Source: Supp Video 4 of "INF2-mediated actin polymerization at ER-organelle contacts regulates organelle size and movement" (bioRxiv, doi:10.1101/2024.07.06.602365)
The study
The authors use live Airyscan confocal imaging of U2OS cells (a human cell line) to test what INF2, a protein that polymerizes actin, does to endosomes, lysosomes and mitochondria. INF2 has two splice isoforms, one anchored to the endoplasmic reticulum (INF2-ER) and one cytosolic (INF2-Cyto).

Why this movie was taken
It is the endosome part of a comparison of organelle movement between conditions. Only the endosome channel is shown, in grayscale: Rab5-mCherry, an early endosome marker. Five labelled panels, each a different condition. Top, left to right: Control (wild-type); INF2-ER KO (ER isoform knocked out); KO + INF2-ER. Bottom: KO + INF2-ER(K792A), a point mutant impaired in actin polymerization; KO + INF2-Cyto. The added INF2 constructs are GFP-tagged, but GFP is not shown. The bottom right panel holds only the clock, which runs from 0 to 310.929 s over 60 frames (about 5 s apart). Scale bar 10 µm.

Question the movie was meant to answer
Does endosome movement over about 5 min differ between these conditions, and if so, how?

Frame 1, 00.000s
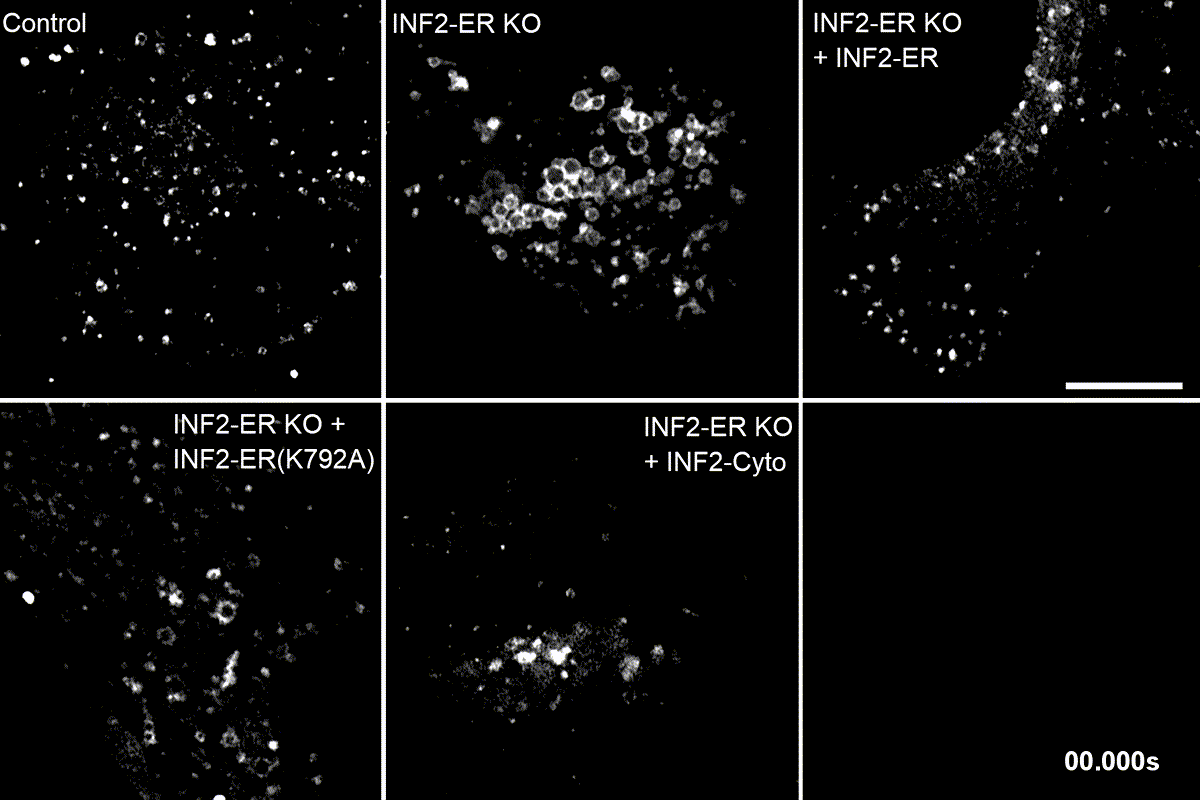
Early endosomes are the sorting stations for freshly internalized membrane. Rab5-GTP on their cytosolic face recruits tethers that drive fusion, while sorting tubules bud and are cut away, so endosome size reflects the balance of the two. Dynein and kinesins carry endosomes along microtubules. In other work, actin polymerized at ER contacts helps endosomes divide, and actin can also push or tether them. INF2 could supply that actin from the ER or from the cytosol, and the movie asks whether losing either source changes endosome movement.

At the start, the control cell holds many small, separate Rab5 endosomes scattered through the cytoplasm. The INF2-ER knockout cell instead carries swollen endosomes, roughly 1–2 µm across, whose Rab5-coated membranes show as rings around unlabelled lumens; many are packed against each other in clusters. This fits failed fission or excess fusion, though high Rab5-mCherry expression can also enlarge endosomes. The cell given INF2-ER back has small, dispersed endosomes again. With K792A some ring-shaped endosomes persist among small ones, and with INF2-Cyto the brightest endosomes bunch in one region, amid diffuse signal that is probably cytosolic Rab5. Each condition is represented by one field, and a single frame cannot yet show mobility.

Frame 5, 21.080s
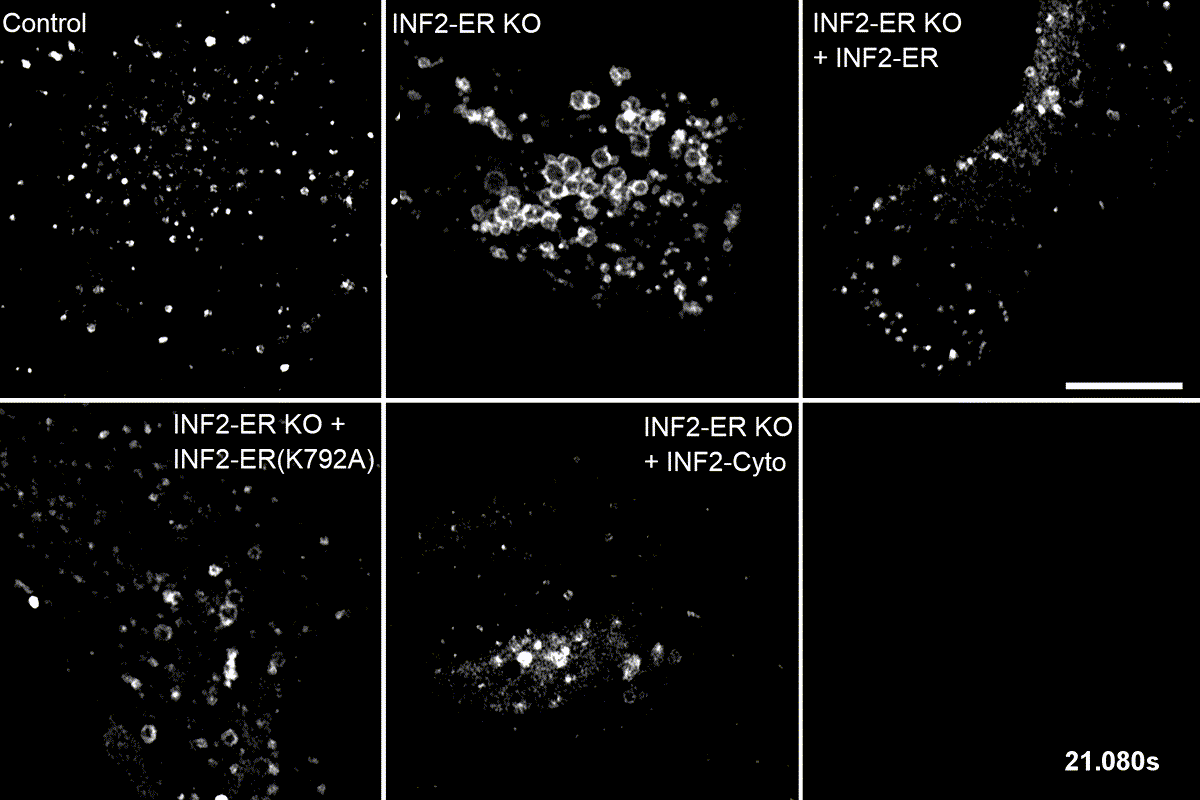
The swollen INF2-ER knockout endosomes are not frozen, but most jostle in place rather than travel. The large rings in the central cluster keep their neighbours and shift by no more than about their own diameter over 21 s. One compact clump near the cell edge does rearrange, stringing out into a row between about 10 and 21 s. This looks like motors pulling linked endosomes along a microtubule, so transport is probably not abolished. Crowding and tethering may hold the packed ones in place; lost INF2 actin could matter either way, by removing a push or by removing a restraint. I see no clear fission or fusion, so the swelling is stable on this timescale.

Control endosomes are no more mobile. Most small ones can be followed from one 5 s sample to the next, with a typical step of only about 0.15 µm and a typical net shift near 0.2 µm over 21 s, close to what the knockout rings do. INF2-ER rescue endosomes behave similarly. K792A's rings and INF2-Cyto's bright bunch mostly hold their places. At this point the conditions differ in endosome size and packing more than in movement.

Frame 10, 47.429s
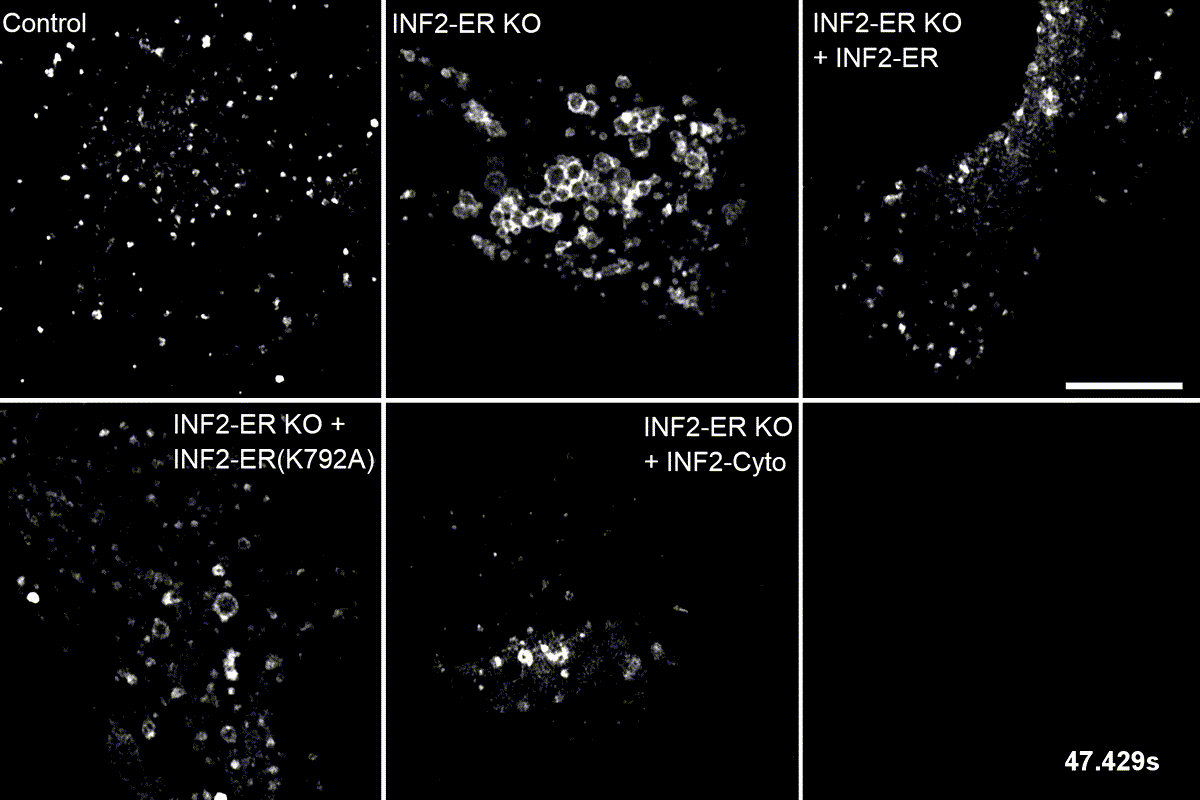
The knockout's swollen endosomes are being pulled back and forth rather than carried away. The clump near the cell edge, strung into a row by 21 s, gathers up by about 32 s, then lengthens and bunches again without net travel. Reversals like this fit opposing dynein and kinesin pulling on tethered endosomes, though elastic recoil is possible. On the outer side of the packed central group, a few endosomes separate by roughly 1–2 µm, and below it others line up in a short chain by 42 s. The contacts are therefore looser than the earlier "keep their neighbours" suggested, although the largest rings stay grouped. This favours crowding and tethering over complete loss of motor transport.

K792A gives the clearest candidate fusion so far. Two rings, about 1.4 and 1.2 µm across, touch until 42 s; by 47–53 s the smaller one is gone and the remaining ring is about 1.7 µm. That is close to the 1.8 µm expected if their membranes merged, so fusion is more likely than a focus shift, though merging lumens are not labelled. INF2-Cyto's bright endosomes stay bunched, while control and INF2-ER rescue endosomes remain small and dispersed, with many bright ones drifting less than 1 µm.

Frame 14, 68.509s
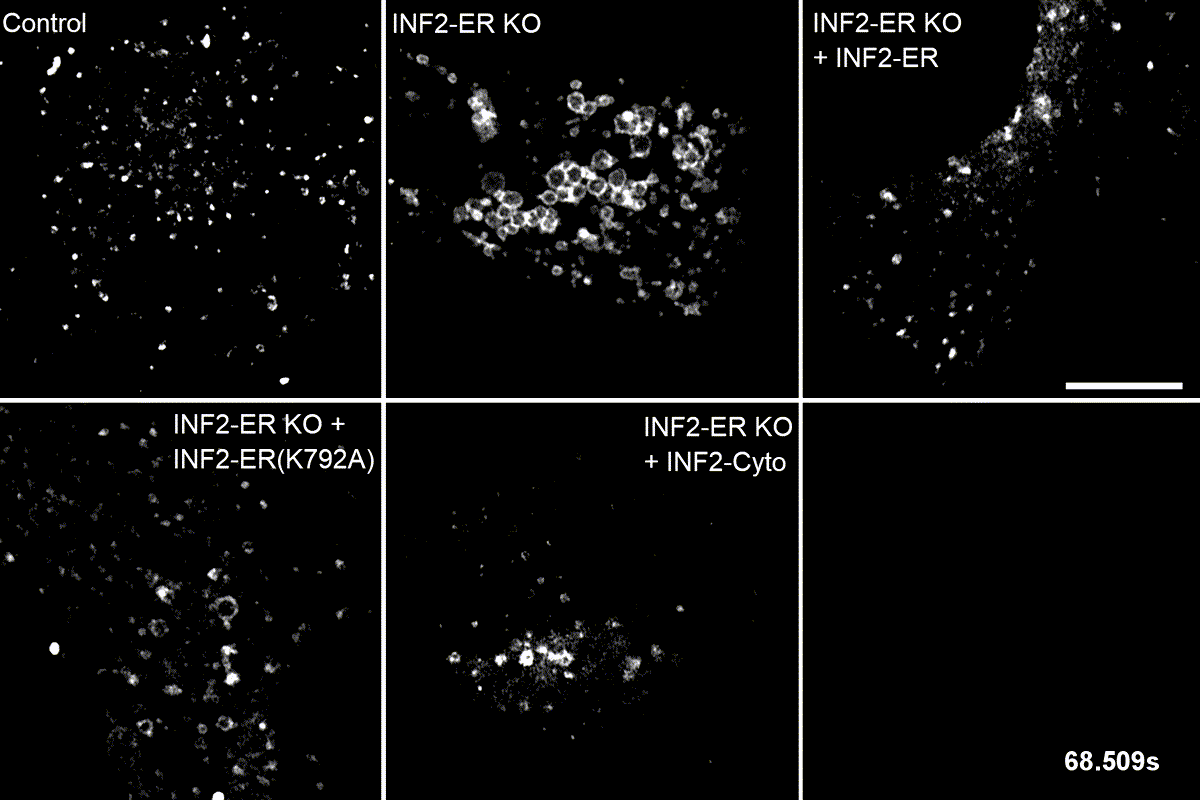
The clearest directed movement in this interval comes from the K792A cell. A compact, very bright endosome, set apart from the rest, travels about 5 µm in 21 s without reversing, gaining speed to roughly 0.4 µm/s. That suits microtubule-motor transport and suggests long runs do not need INF2-ER's normal actin polymerization, though this is one endosome and may belong to a neighbouring cell. The large ring in the same field barely moves. Below it, an elongated Rab5 body about 4 µm long thins in the middle between about 63 and 68 s and becomes two parts. This could be a division, or two docked endosomes parting; a faint bridge remains, so it is not yet decided.

In the knockout, the packed cluster facing the cell edge loosens into a row of distinct swollen rings, and the short chain below the central group breaks up by about 63 s. The edge clump pivots without leaving. The endosomes therefore swap neighbours while remaining swollen, as expected if reversible contacts, rather than complete fusion, hold them together. INF2-Cyto's bright endosomes stay bunched, but one bright member now shows a dark lumen, so swollen endosomes persist in that cell too. Control and INF2-ER rescue show no clear shift in behaviour.

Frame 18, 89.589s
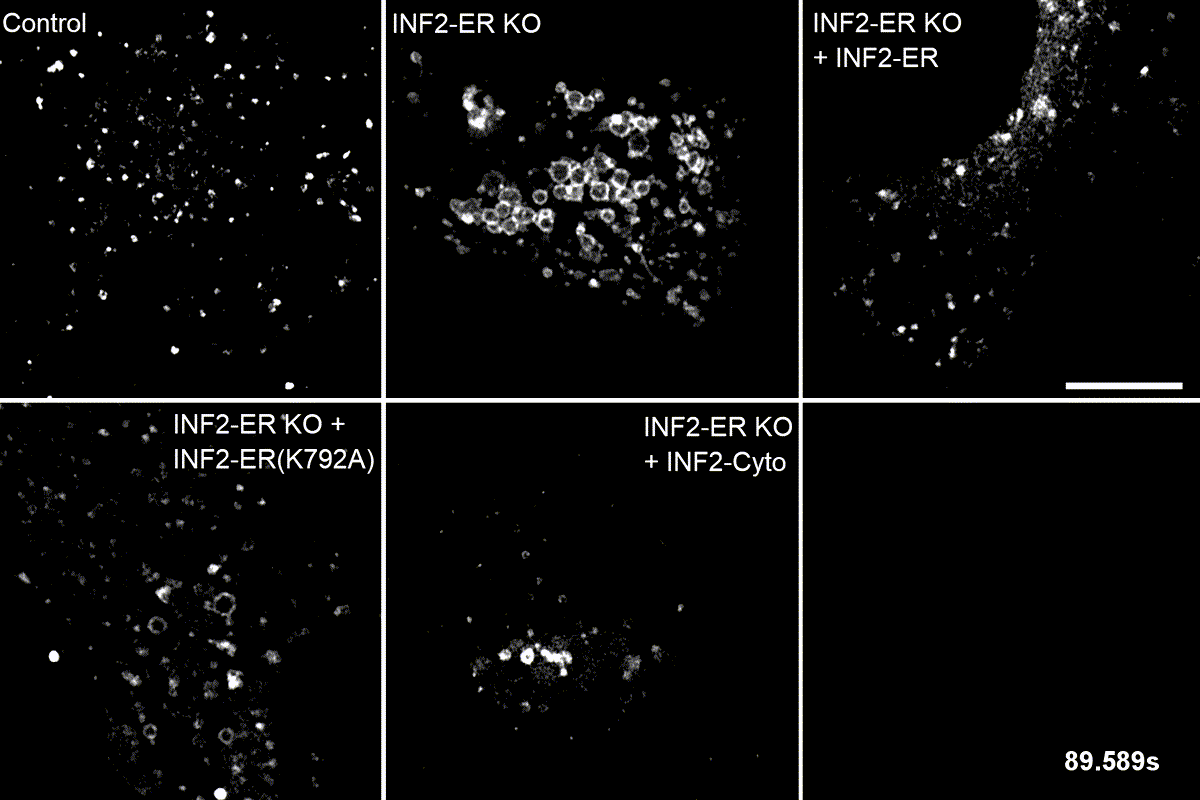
The fast K792A endosome ends its run: it covers a further 1.1 µm by about 74 s, then slips back about 0.4 µm and stays almost still to 90 s. Motor-driven early endosomes commonly alternate runs and pauses, so it may have lost its motors' grip or met opposing ones; its halt does not show that the mutant limits transport. The large K792A rings shift only about 1 µm or less. The two parts of the elongated body below them stay separate through 90 s, their centres nearly 3 µm apart, which strengthens the case for a division or a parting of docked endosomes.

In the INF2-ER knockout, the edge clump compacts by about 79 s and lengthens again by 90 s without leaving, repeating the earlier cycle. The central rings jostle in two groups, with one swollen ring held in the gap, so they remain loosely confined. At 90 s, a bright endosome below them bears a thin tail about 3.5 µm long. It could be a tubule drawn out along a microtubule, but it appears in one frame and shows no cut, so it is not evidence of fission.

INF2-Cyto's bright bunch stays put, and bright control and rescue endosomes mostly drift well under 1 µm.

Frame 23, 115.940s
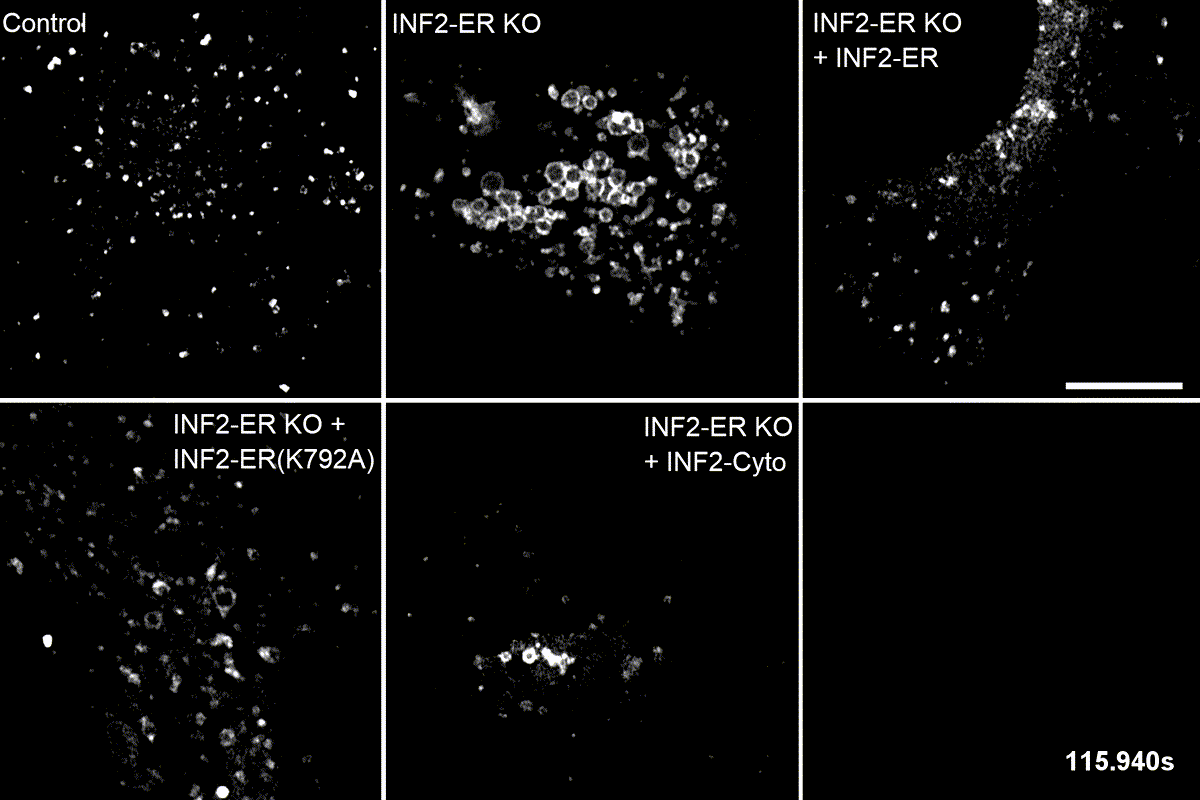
The knockout's endosomes are still exchanging contacts without dispersing. The swollen ring that sat in the gap between the two central groups moves onto one of them by about 100 s and stays docked there as a bridge, so the groups now nearly touch. Its Rab5-coated outline remains visible beside its neighbours, so this is docking rather than complete fusion. The edge clump stays in place but its rings blur, so tight packing or a focus shift hides any further stretching cycle.

The thin tail below the band stays attached to the same bright endosome through about 105 s, still some 3 µm long, and is shorter and curved by 111 s. A tail lasting about 20 s is more likely a real tubule than a passing neighbour. It then becomes unrecognisable; retraction, a cut or loss of focus could each explain that.

In K792A, the formerly fast endosome mostly idles, then shifts almost 1 µm in the last step, too little to show a new run. The large rings move about 0.5 µm. INF2-Cyto's bright bunch holds its place. Control endosomes typically shift about 0.2 µm over 20 s, much like the rings packed in the knockout's central band, while knockout endosomes outside the band typically shift nearly 0.4 µm. Packing, more than swelling, therefore seems to hold endosomes still.

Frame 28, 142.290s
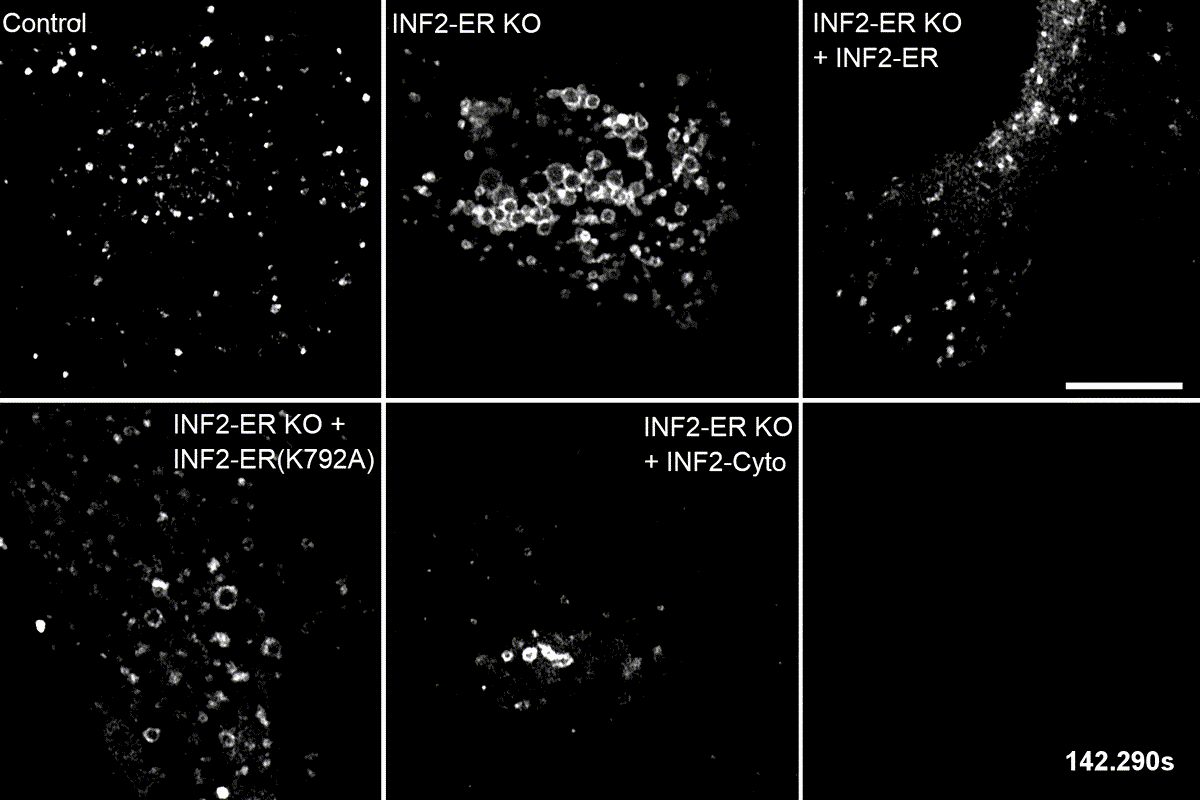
The clearest transport this time is in the control: a bright endosome near the lower edge of the field holds still until about 121 s, runs roughly 3.5 µm in 10 s, then parks through 142 s. Its run-and-pause pattern and speed, about 0.4 µm/s, suit microtubule motors and resemble the earlier K792A run. That weakly supports motors working similarly with or without INF2-ER's actin polymerization. The K792A runner itself now creeps only about 1.4 µm over 26 s, while the largest K792A ring becomes rounder and clearer in place, through relaxing membrane tension or a focus shift.

In the knockout, the two central groups stay pressed into one band of distinct rings, so docking without complete fusion still fits. A small bright endosome beside the band moves about 1 µm outward, and endosomes outside the band shift more than those packed inside it, consistent with crowding or tethering restraining the band.

INF2-Cyto's bright bunch stays put, but several of its members now resolve as rings around dark lumens as the surrounding haze fades. They were probably swollen all along, so cytosolic INF2 has not fully restored small endosomes in this cell. Bright rescue endosomes mostly drift.

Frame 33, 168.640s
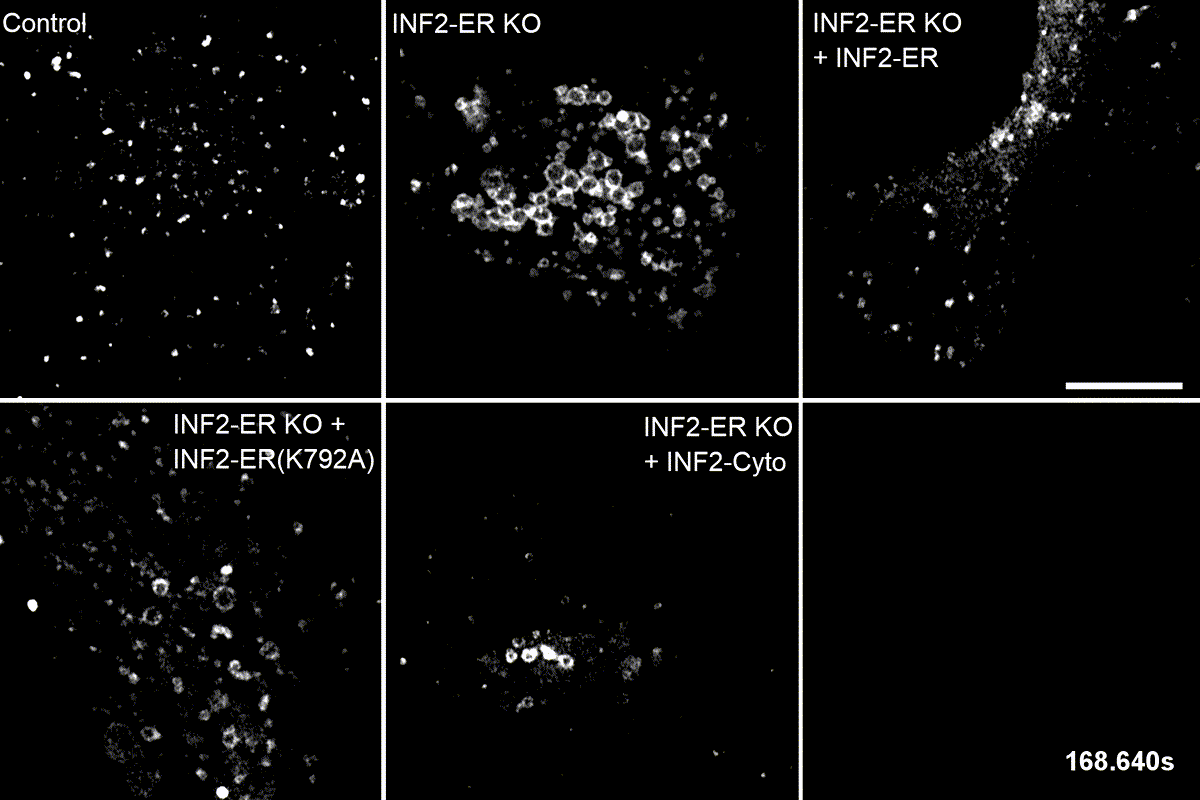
The knockout's swollen endosomes again rearrange without dispersing. At the outer end of the cell, beyond the central band, a compact knot of rings strings out into a row of about four by roughly 163 s and holds that shape at 169 s. Pulling along a microtubule could do this, as suggested for the edge clump, though neighbours sliding apart is also possible. The large rings in the central band shift little relative to one another and keep individual outlines, so persistent docking still fits. Smaller endosomes below the band briefly form elongated, linked shapes between about 153 and 163 s. These could be tubules or passing neighbours, and I see no clear cut.

Elsewhere, transport comes in short hops. The K792A runner jumps about 1.7 µm by 153 s, then stops; in the INF2-ER rescue, one bright endosome moves about 1.4 µm by 158 s. Similar hops with and without normal INF2-ER actin polymerization again point to motors working in both. INF2-Cyto's bright bunch stays put with its lumens still visible, and bright control endosomes mostly drift.

